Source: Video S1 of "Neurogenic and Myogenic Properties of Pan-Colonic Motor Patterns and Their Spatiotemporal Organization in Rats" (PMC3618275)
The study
The authors remove the whole colon from adult male Sprague-Dawley rats, flush it, fix it at both ends in a warm, gassed Krebs bath and fill it with phosphate buffered solution. They film it from above, turn changes in width into maps, and test how nerves and muscle control its movements using drugs.

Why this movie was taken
It is part of the basic description of colon movements, without nerve-blocking drugs. During the recording, liquid is let into the proximal end by gravity (usually 2-3 ml over about 9 s); the moment is not stated. The outflow tube is open, with a starting internal pressure of 5 cm H2O. Single view, ordinary video with no fluorescent marker: the colon is pale on black. The visible section is 7.5 cm long; about 1.5 cm at each end is out of view. Real time; no clock or scale bar seen in the frames supplied. Which side is proximal is not stated.

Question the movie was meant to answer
How does the width of the colon change along its length over time, around the infusion and without further stimulus?

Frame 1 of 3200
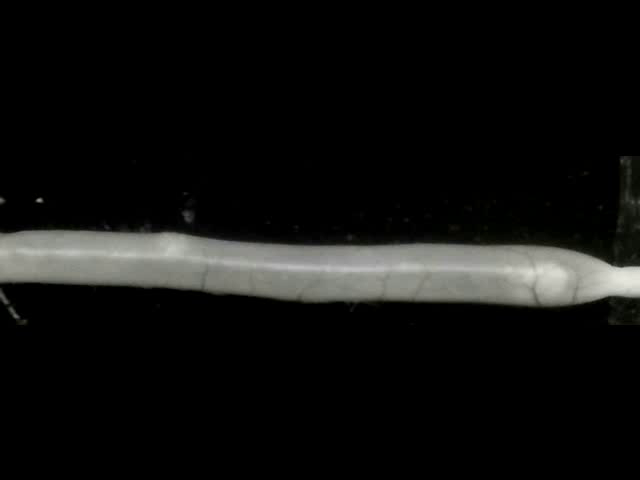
The rat colon is a muscular tube that carries its own control system, so it can keep moving outside the body. Its circular muscle narrows the lumen and its longitudinal muscle shortens the wall. From other work, interstitial cells of Cajal pace this muscle with rhythmic electrical activity, while the enteric neurons in the wall sense stretch and coordinate excitation and inhibition along the gut, turning local squeezes into travelling contractions. With no nerve blocker present, both systems are available here. The infusion will stretch the proximal wall, testing how the colon answers distension and what it does without further stimulus.

At this moment most of the visible colon is distended and probably relaxed: its fluid-filled wall is smooth and nearly even in width, with no ring of contraction along the main length, and fine vessels cross its surface. At one end the tube tapers steeply into a narrow, paler segment. Circular muscle there is probably contracted, since a closed, thickened wall would scatter more light, but restraint near the fixed end could also hold it narrow. One frame cannot tell whether this constriction is sustained or travelling, nor whether that end is proximal or distal.

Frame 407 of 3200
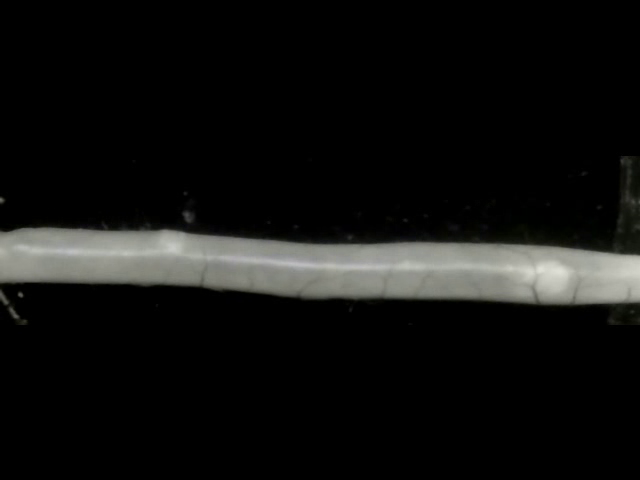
The circular muscle at the narrowed end relaxes, ending the constriction without sending a contraction into the visible colon. It opens in stages because the muscle keeps pulsing: the neck re-tightens a little near frames 85, 180 and 280, about 100 frames apart, and each pulse is weaker or shorter than the opening that follows. By now the steep taper has become a gentle slope. The segment also loses much of its paleness and a surface vessel comes into view, as expected if a thick, closed wall is being stretched thinner over fluid. Nearby vessels do not shift along the gut, so this is mainly radial opening, with little longitudinal shortening.

This makes fixed restraint an unlikely cause of the original narrowing; contracted muscle fits better. The regular pulses suggest that pacemaker activity rides on fading tone, while the relaxation probably reflects falling excitatory drive, perhaps helped by inhibitory neurons releasing nitric oxide. Fluid entering under pressure could also push the segment open, but the rest of the colon keeps nearly the same width and shows no clear distension, so the infusion cannot be placed here. No propulsive wave is visible; the colon remains largely quiescent.

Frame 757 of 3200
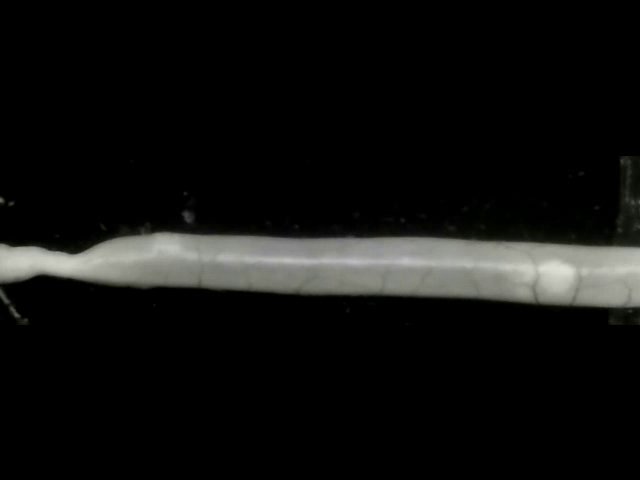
A strong contraction of the circular muscle enters the colon from the end opposite the earlier constriction and begins to travel along it. After a quiet phase, the wall there narrows quickly and turns pale, as expected for thick, contracted muscle. The narrowest point and the sloping front then advance toward the middle, while the segment behind stays mostly narrow. Landmarks ahead barely shift along the gut, so circular narrowing dominates over longitudinal shortening.

As this contraction appears, the far, formerly constricted end finishes opening, and the tube ahead loses its slight waist and becomes a little fuller. Displaced fluid probably distends this compliant wall; descending inhibition could also be relaxing it, and infused fluid may contribute. The advancing front resembles the start of a neurally driven, long-distance contraction, perhaps triggered by stretch. That would suggest the contracting end is proximal, but the infusion moment remains uncertain, and propagation beyond this first stretch is not yet shown.

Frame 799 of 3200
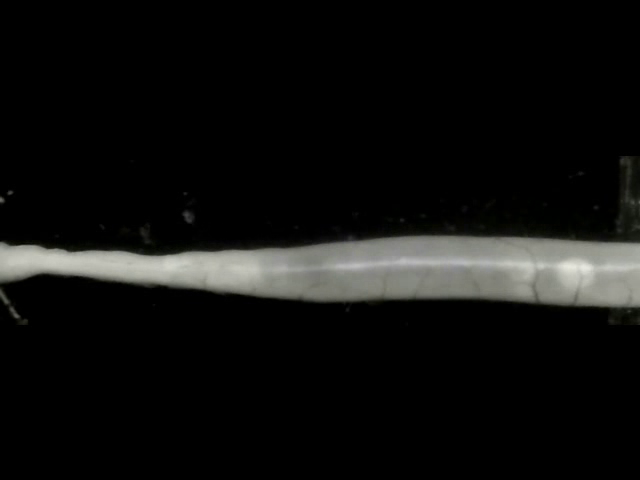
The circular muscle contraction is now propagating, which settles what the last note left open. It has spread from the contracting end to nearly the middle of the visible colon. It recruits new muscle at its front while the muscle behind stays contracted, so the shoulder of wide gut becomes a long, pale, narrow segment rather than a lone moving ring. A vessel on this stretch shifts only slightly along the gut as the wall around it narrows, so activation is passing through the wall, not dragging tissue with it.

Ahead, the gut fills fairly evenly, gaining about 6-7% in width from the middle to the far edge of view, as expected if displaced fluid enters a compliant, perhaps neurally inhibited, segment. A bright body under the far wall, perhaps a trapped bubble, starts to slide past a wall vessel, moving about 2 mm away from the contraction, so contents are probably being pushed that way. The front has also lengthened into a gentle taper, probably because muscle there is only partly activated or is closing against fluid. Sustained, spreading contraction fits a neurally driven long-distance contraction, with ascending excitation perhaps maintaining the squeeze. Still, this movie alone cannot exclude myogenic conduction, and neither expulsion nor the infusion moment is visible.

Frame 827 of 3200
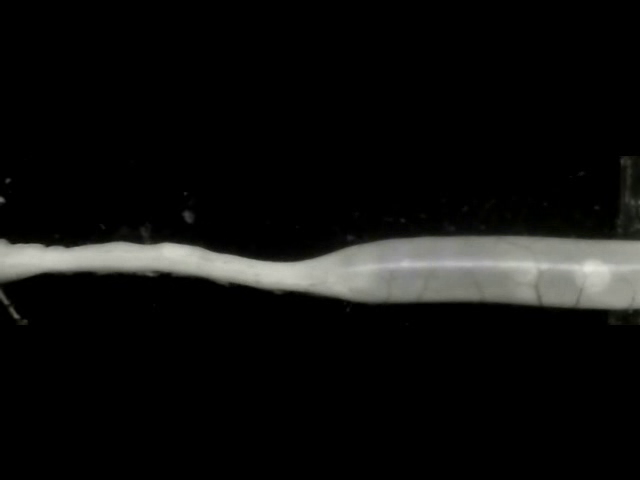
The long-distance contraction pushes past the middle of the colon and tightens at its leading edge. The pale boundary of contracting wall first advances by roughly a centimetre; the circular muscle behind it then closes further, turning the gentle taper into a narrow neck with a steep shoulder. This supports the earlier idea that muscle in the taper was only partly activated. The segment behind stays contracted, so there is still no relaxing trailing edge.

The contracted segment also bows sideways, while vessels ahead shift about half a millimetre away and a pale patch behind hardly moves along the gut. The squeezed wall therefore seems to lengthen, as tissue of fixed volume would if circular muscle contracts while longitudinal muscle fails to shorten the segment.

The far quarter of the visible tube widens by about 6%, which stores roughly 0.1 ml if the gut is round, while the whole visible section loses slightly more than that. Displaced fluid is thus partly held by the compliant gut ahead and partly leaves the view, perhaps toward the open outflow. The bubble-like body slides about another 2 mm the same way and then stops. That favours the contracting end being proximal, though flow itself is not visible.

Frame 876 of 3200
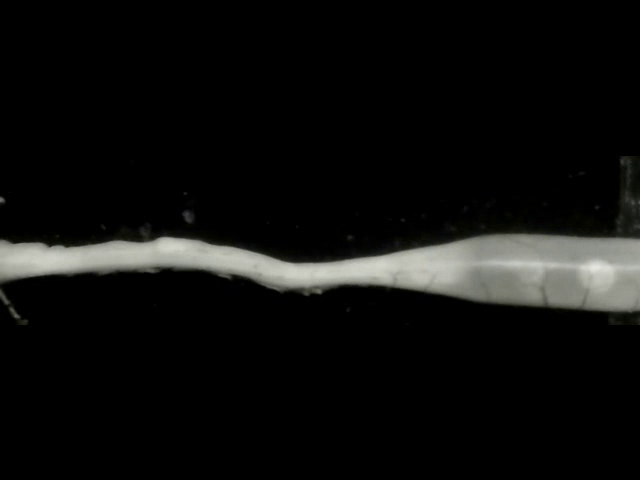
The long-distance contraction recruits roughly another centimetre and a half of circular muscle, so well over half of the visible colon is now contracted or contracting. Closure is sequential: the old neck tightens first and then holds, while the wall farther along stays wide before narrowing quickly. A branching vessel ahead of the earlier neck stays close to its place as the wall closes around it, again showing activation passing through tissue.

The wall turns pale while the tube is still wide, and the steep shoulder stretches back into a long taper. Paleness therefore cannot depend only on a closed lumen, as I first suggested; muscle probably begins developing tension before it can shorten against the fluid. The remaining wide segment fills slightly and its vessels move up to a millimetre away from the contraction, consistent with displaced fluid loading it and the squeezed wall lengthening. Sustained closure behind would prevent backflow, but outflow and nerve activity remain unseen.

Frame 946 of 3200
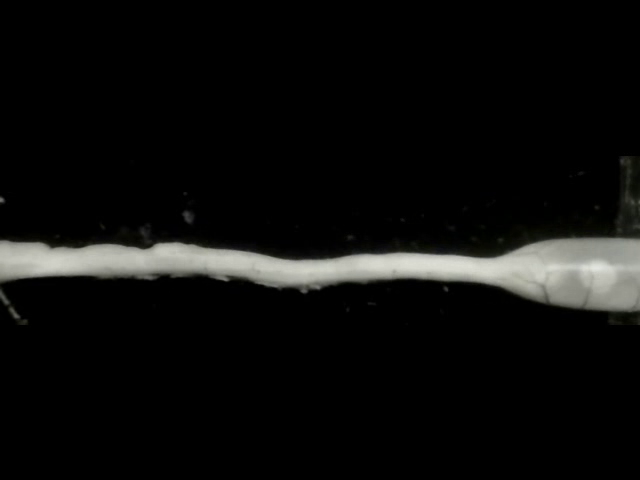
The long-distance contraction recruits almost all of the visible colon, leaving only a short fluid-filled pocket at the end that began the movie constricted. The fully narrowed muscle advances by well over a centimetre, quickly at first and then more slowly, while the shoulder ahead moves only about 0.8 cm. The long taper therefore steepens as muscle that had already turned pale closes, supporting the idea that tension develops before shortening. A vessel at the old shoulder stays nearly in place as the wall closes around it.

The pocket does not widen, although the contraction has emptied much of the tube behind it. If the gut is round, the visible section has lost about 0.4 ml in this step and nearly 1 ml since the wave began to travel. Most displaced fluid has thus probably passed beyond view, which strengthens the case for aboral propulsion toward the open outflow.

The wall behind remains contracted, but its sideways bow partly straightens and vessels ahead barely shift. The earlier lengthening has thus stopped or eased, perhaps because longitudinal muscle is now adding tension. Nerve activity remains inferred.

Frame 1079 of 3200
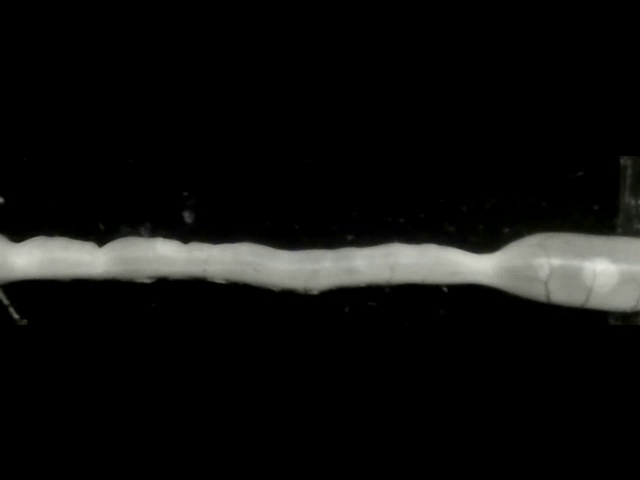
The long-distance contraction stops advancing about one and a half centimetres from the visible far end, and the circular muscle begins to relax. The front reaches its farthest point near frame 979; by about frame 1021 its leading few millimetres have reopened into the pocket. The sleeve behind holds until about frame 1050, then widens almost at once along most of its length, giving the contraction a trailing edge at last. The middle gains up to half its width and loses paleness, as expected when fluid stretches a relaxing wall, but it is still narrower than the distal pocket.

Just behind the stalled front, a short neck stays narrow longest. The pocket is undiminished while the visible tube regains about 0.5 ml, so fluid is entering from out of view. Its source is uncertain. In a closely similar rat preparation, fluid flows back into the colon after such a wave (PMC11101669), and a pocket open to the outflow could stay full while feeding the sleeve through the neck. Proximal inflow would look much the same, and nothing here marks the infusion.

Shallow pale indentations about a centimetre apart appear near the presumed proximal end. They may be local rings of muscle activity returning as excitatory drive fades.

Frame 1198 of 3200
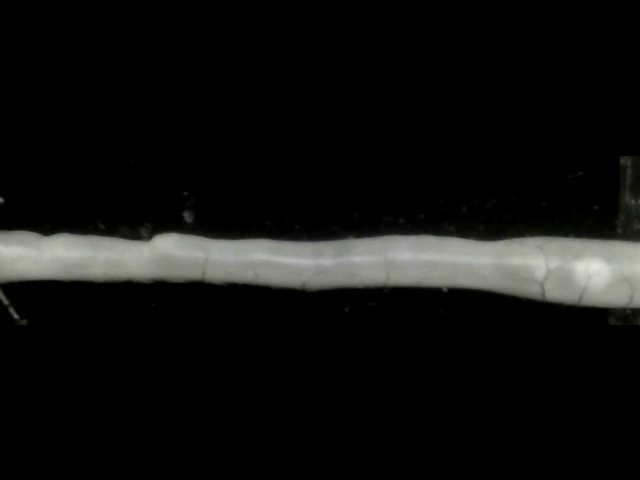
The long-distance contraction finishes relaxing, and rhythmic activity of the circular muscle takes over. Two sources appear to be active. Shallow rings start near the proximal edge and travel about 1.4 cm distally in some 115 frames. Others start just upstream of the middle and spread both ways: one part runs proximally and meets the first set about 1.6 cm from the visible proximal edge, where both end, while the other runs distally to the stalled neck. The neck opens by about frame 1119, narrows again near frame 1171 as this ring arrives, then reopens, so it was probably not only residual tone but also part of the rhythm.

The pattern repeats about every 90 frames. Rings that only dent the wall and meet head-on probably mix fluid more than they empty the gut, and extinction where they meet is what colliding waves leave behind as muscle or pacemaker cells become refractory. In other rat colons such ripples often change direction and survive tetrodotoxin, pointing to pacing by interstitial cells of Cajal (PMC11101669); here that origin is inferred.

The middle widens by about another fifth and its vessels reappear as the wall stretches. The distal pocket narrows by about a tenth as the neck opens, so some fluid probably returns from it, although the visible total still rises. Infusion remains unplaced.

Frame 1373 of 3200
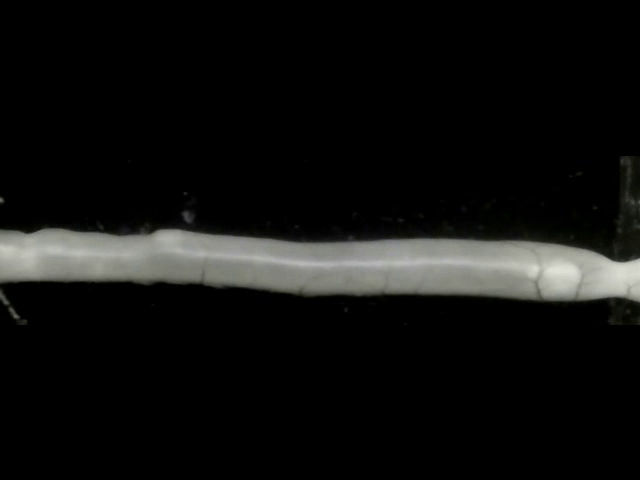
The distal circular muscle now makes its own ring contraction, with no long-distance wave arriving from upstream. First the pocket narrows slightly and the middle fills about another tenth, leaving nearly even width; then from about frame 1315 a pale neck forms near the distal edge and loses roughly 40% of its width. Gut beyond stays wider, so this is a local ring. It lies at the end that began the movie constricted, suggesting this region contracts repeatedly, perhaps triggered by stretch or driven by pacemaker cells.

The ring creeps about a millimetre distally, yet the bubble-like body under the wall moves about 3 mm proximally past a wall vessel, mostly within some 20 frames as the neck begins to form. Some contents are thus probably pushed backward, though a bubble could also float toward higher, wider gut.

Proximal ripples keep travelling distally, 90-100 frames apart, and still end about 1.6 cm from the visible proximal edge, where weaker dents arrive from the middle. The distal ring starts far beyond their reach, so the two appear to be separate activities. No infusion is evident.

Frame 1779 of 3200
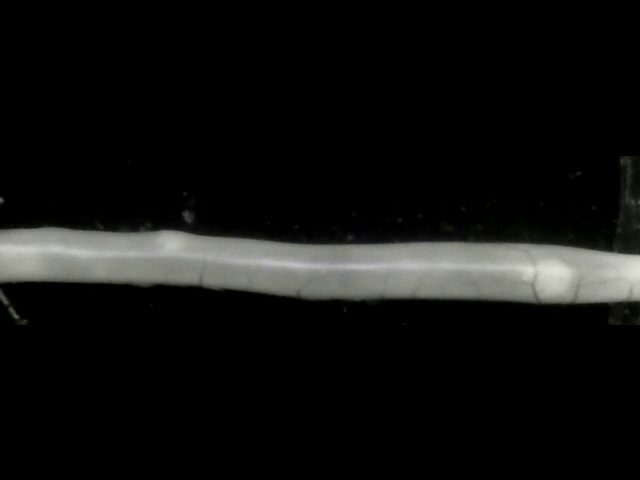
The distal circular muscle first strengthens its contraction and spreads it to the edge of view, then slowly relaxes. By about frame 1400 the neck has lost about another quarter of its width, and the gut beyond, wider before, has narrowed and paled with it. What I called a local ring thus becomes a contracted segment at least 3 mm long, possibly the near end of activity continuing out of view. It holds until about frame 1508, then reopens in steps, because the muscle tightens again near frames 1520, 1610 and 1700, roughly every 90-100 frames, much as it pulsed during the first distal constriction. Its vessel reappears as the wall stretches.

The gut upstream stays distended and nearly constant in width, so this contraction is not the arrival of a long-distance wave. The stepwise opening probably reflects fading muscle tone with a pacemaker rhythm riding on it, while fluid pressure stretches the wall. The bubble-like body, displaced roughly another millimetre proximally as the neck tightened, does not clearly return.

Shallow proximal dents persist at a similar interval but are faint by the end, so the ripples may be weakening. No distension marks the infusion.

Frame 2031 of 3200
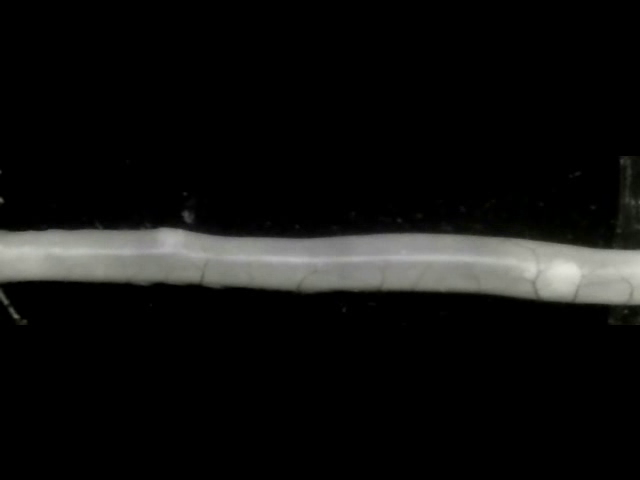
The distal circular muscle finishes relaxing, leaving the whole visible colon distended with no constricting ring. The distal edge regains nearly a fifth of its width, most of it by about frame 1821 and the rest slowly, and its vessels show clearly again, as expected if pressure stretches muscle that is losing tone.

The middle at first narrows by 5-10% and pales slightly. It then refills from about frame 1905 to about its earlier width, bowing about a millimetre sideways. Weak muscle tone that fades is one explanation; fluid moving into the opened distal segment could explain the narrowing but not easily the paling. Because the distal end does not narrow as the middle refills, a little fluid probably enters from beyond the view, at either end. It amounts to only about 0.1 ml, far too little to identify as a 2-3 ml infusion.

The bubble-like body drifts distally by about a millimetre, mostly in the last 50 frames, a partial return. Proximal dents remain faint, and no propagating contraction front has formed.

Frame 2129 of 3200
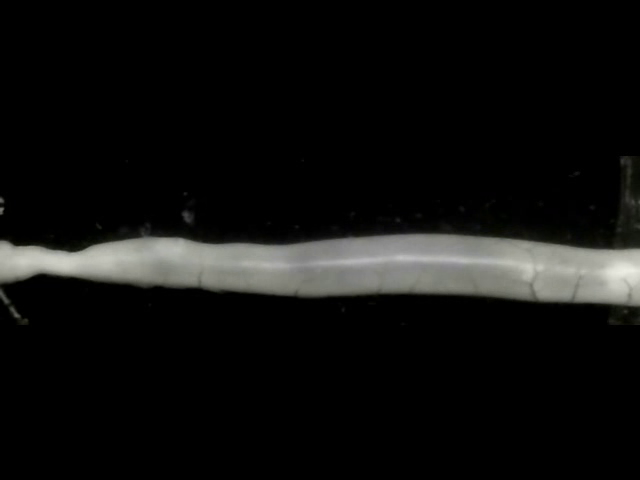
A second strong contraction of the circular muscle enters from the presumed proximal end, as the first long-distance contraction did. By frame 2047 the previously full wall there pales and narrows. The neck then creeps about half a centimetre distally, losing roughly half its original width, while the gut just behind stays partly narrowed and slightly wider than the neck. Weak activity advances gradually until about frame 2113, then spreads quickly to about three centimetres, where the gut has paled faintly and narrowed only slightly. Excitation is therefore recruiting muscle well ahead of the neck, but paling and narrowing begin together there, so this stretch does not show tension building before closure.

The bubble-like body moves about 7 mm distally past a wall vessel, mostly by frame 2064, without a distal ring to push it. The contraction probably drives fluid along the open lumen, supporting this direction as aboral. The middle becomes only marginally fuller, so displaced fluid may leave the view. The preceding gentle refill could have triggered this response through stretch-sensitive nerves, but no clear infusion precedes it.

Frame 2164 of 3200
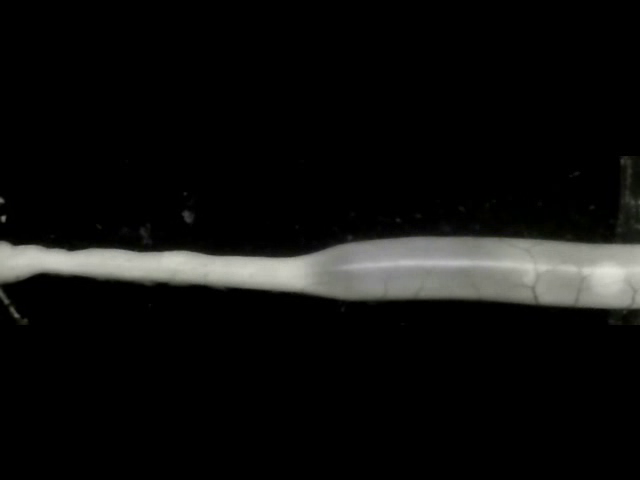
The second contraction matures into a long-distance contraction, as circular muscle along about two and a half centimetres closes almost in unison. The neck does not simply sweep forward: it hardly tightens, while the paled wall ahead loses roughly a third of its width, turning the bulge into a narrow sleeve ending in a steep shoulder near the middle. The pale boundary advances only about 3-4 mm meanwhile. Paling and narrowing deepen together here, so weak, widespread recruitment is now becoming strong closure. Coordinated excitatory nerve input could produce such broad closure, though fast conduction through muscle is not excluded.

The gut ahead accepts displaced fluid: the middle barely widens, but the distal edge fills by about 15%, reaching much the same width as it did when the first wave had travelled this far. Pressure, perhaps aided by descending inhibition, probably distends it. The bubble-like body slides back about 2-3 mm proximally, mostly after frame 2149, while fluid should be moving the other way. Buoyancy in the changing slope of the gut could explain this, so it is a poor tracer of flow. Vessels shift only about half a millimetre distally, so activation again passes through the wall.

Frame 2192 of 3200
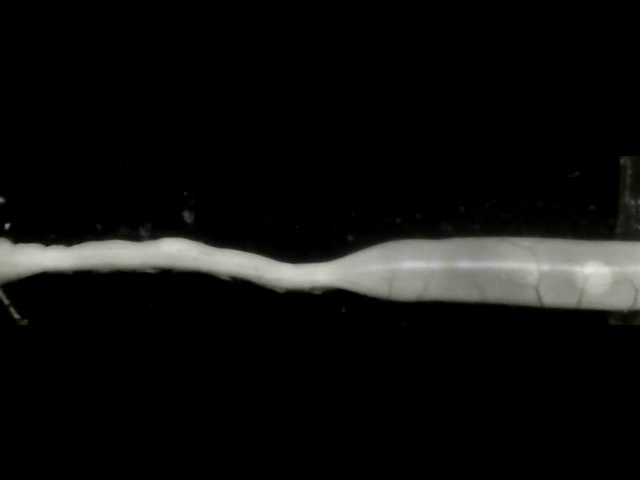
The long-distance contraction closes its leading edge while activation runs on into gut that is still wide. The sleeve's front end loses about a quarter of its width and becomes the tightest neck, and closure advances by about half a centimetre. Ahead of it, the steep shoulder stretches into a taper several millimetres longer. Wall a few millimetres beyond the taper pales faintly at almost full width, hinting that tension may precede closure here.

The sleeve behind keeps its width, with no relaxing trailing edge, but bows sideways by about 1.5 mm while vessels ahead shift about half a millimetre distally. As in the first wave, squeezed tissue probably lengthens because longitudinal muscle does not shorten it enough.

The distal edge widens only about 5%, so displaced fluid is partly retained and probably partly leaves the view. The bubble-like body nevertheless slips another 1-2 mm proximally past the wall vessels, mostly early on; buoyancy or recirculation could explain this, so it remains an unreliable tracer of net flow.

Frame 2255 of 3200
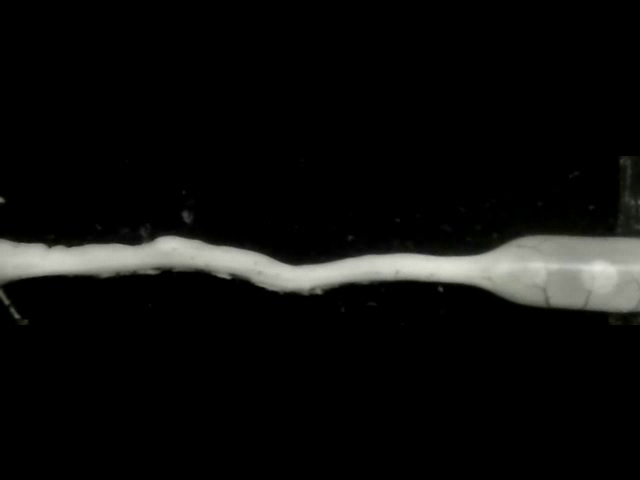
The second long-distance contraction recruits roughly another centimetre and a half of circular muscle, leaving a fluid-filled distal pocket only slightly longer than when the first wave stalled. Activation and closure run at different paces: the shoulder of wide gut jumps almost a centimetre ahead by about frame 2213, then advances only about 4 mm more while the paled taper behind it narrows and steepens. A stretch with two wall vessels loses more than half its width, yet the vessels shift only about 0.8 mm distally. This again fits excitation passing through the wall, with modest lengthening of squeezed tissue.

The pocket widens by about 10%, and the bubble-like body inside moves about a millimetre distally, roughly with the wall. That gain is far smaller than the volume squeezed out, and the closed sleeve behind does not refill, so most fluid has probably moved beyond the visible section, as expected for propulsion toward the outflow. Maintained upstream tone would prevent backflow. Whether this wave also stops here is not yet shown, and its neural drive remains inferred.

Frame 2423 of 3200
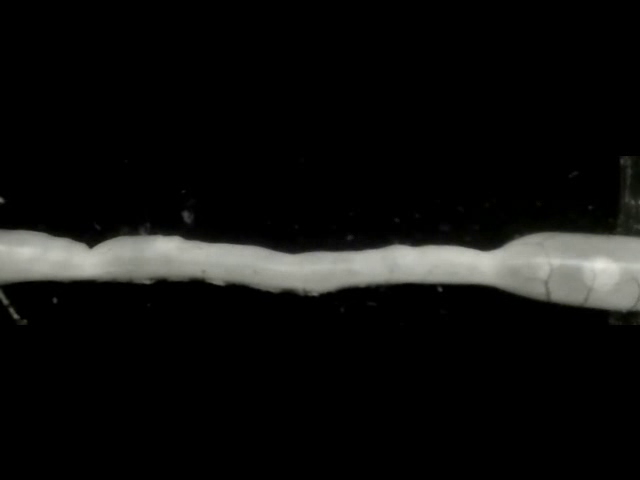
The second long-distance contraction stalls about where the first did, then relaxes. Its front creeps only 3-4 mm farther by about frame 2323, within a millimetre of the first wave's limit, and the distal pocket persists. The sleeve's sideways bow partly straightens meanwhile, perhaps because longitudinal muscle is now adding tension. The repeated stopping place suggests a regional limit to recruitment, though other waves filmed in what looks like the same colon run about a centimetre farther, so the limit is probably not fixed.

Relaxation begins at the leading edge, which gives back about 3 mm by frame 2383; the distal half of the sleeve softens next, and near frame 2400 the rest widens almost together. Much of the sleeve regains roughly a third of its width and loses paleness, so fading excitatory drive probably lets fluid stretch the wall. The visible tube gains about 0.6 ml while the pocket does not shrink, so fluid again enters from out of view, either from the proximal end or from the outflow through the pocket; infusion is possible but unmarked.

Near the proximal end, a ring about a centimetre from the edge lags as its neighbours widen, advancing perhaps 2 mm distally. Rhythmic activity is probably re-emerging, as it did after the first wave, although part of the notch could be residual tone.

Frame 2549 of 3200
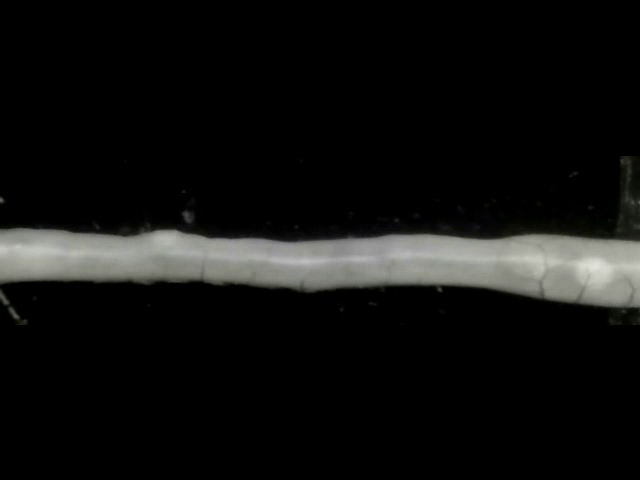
The second long-distance contraction finishes relaxing, and travelling ripples of circular muscle return, as after the first wave. The middle regains about another fifth of its width and its vessels reappear as pressure stretches the softening wall. The stalled neck opens last, gaining roughly 40% in width, mostly after frame 2465.

The distal pocket meanwhile narrows by about a tenth, so some of its fluid probably returns through the opening neck. Its vessels slide about 0.7 mm proximally, as expected if the formerly squeezed wall is losing its extra length. The bubble-like body shifts slightly farther the same way.

The proximal notch proves mainly rhythmic, not residual tone: it moves on about half a centimetre and ends near frame 2461, where dents arriving from the middle side meet it, as the colliding ripples did after the first wave. A new ring follows from about frame 2473 and travels nearly a centimetre distally before ending at about the same meeting place. It passes the old notch's position some 80 frames behind, close to the earlier rhythm. Such regularity suggests pacemaker cells, recovering as excitatory drive fades, but their role remains inferred. Infusion is still not identifiable.

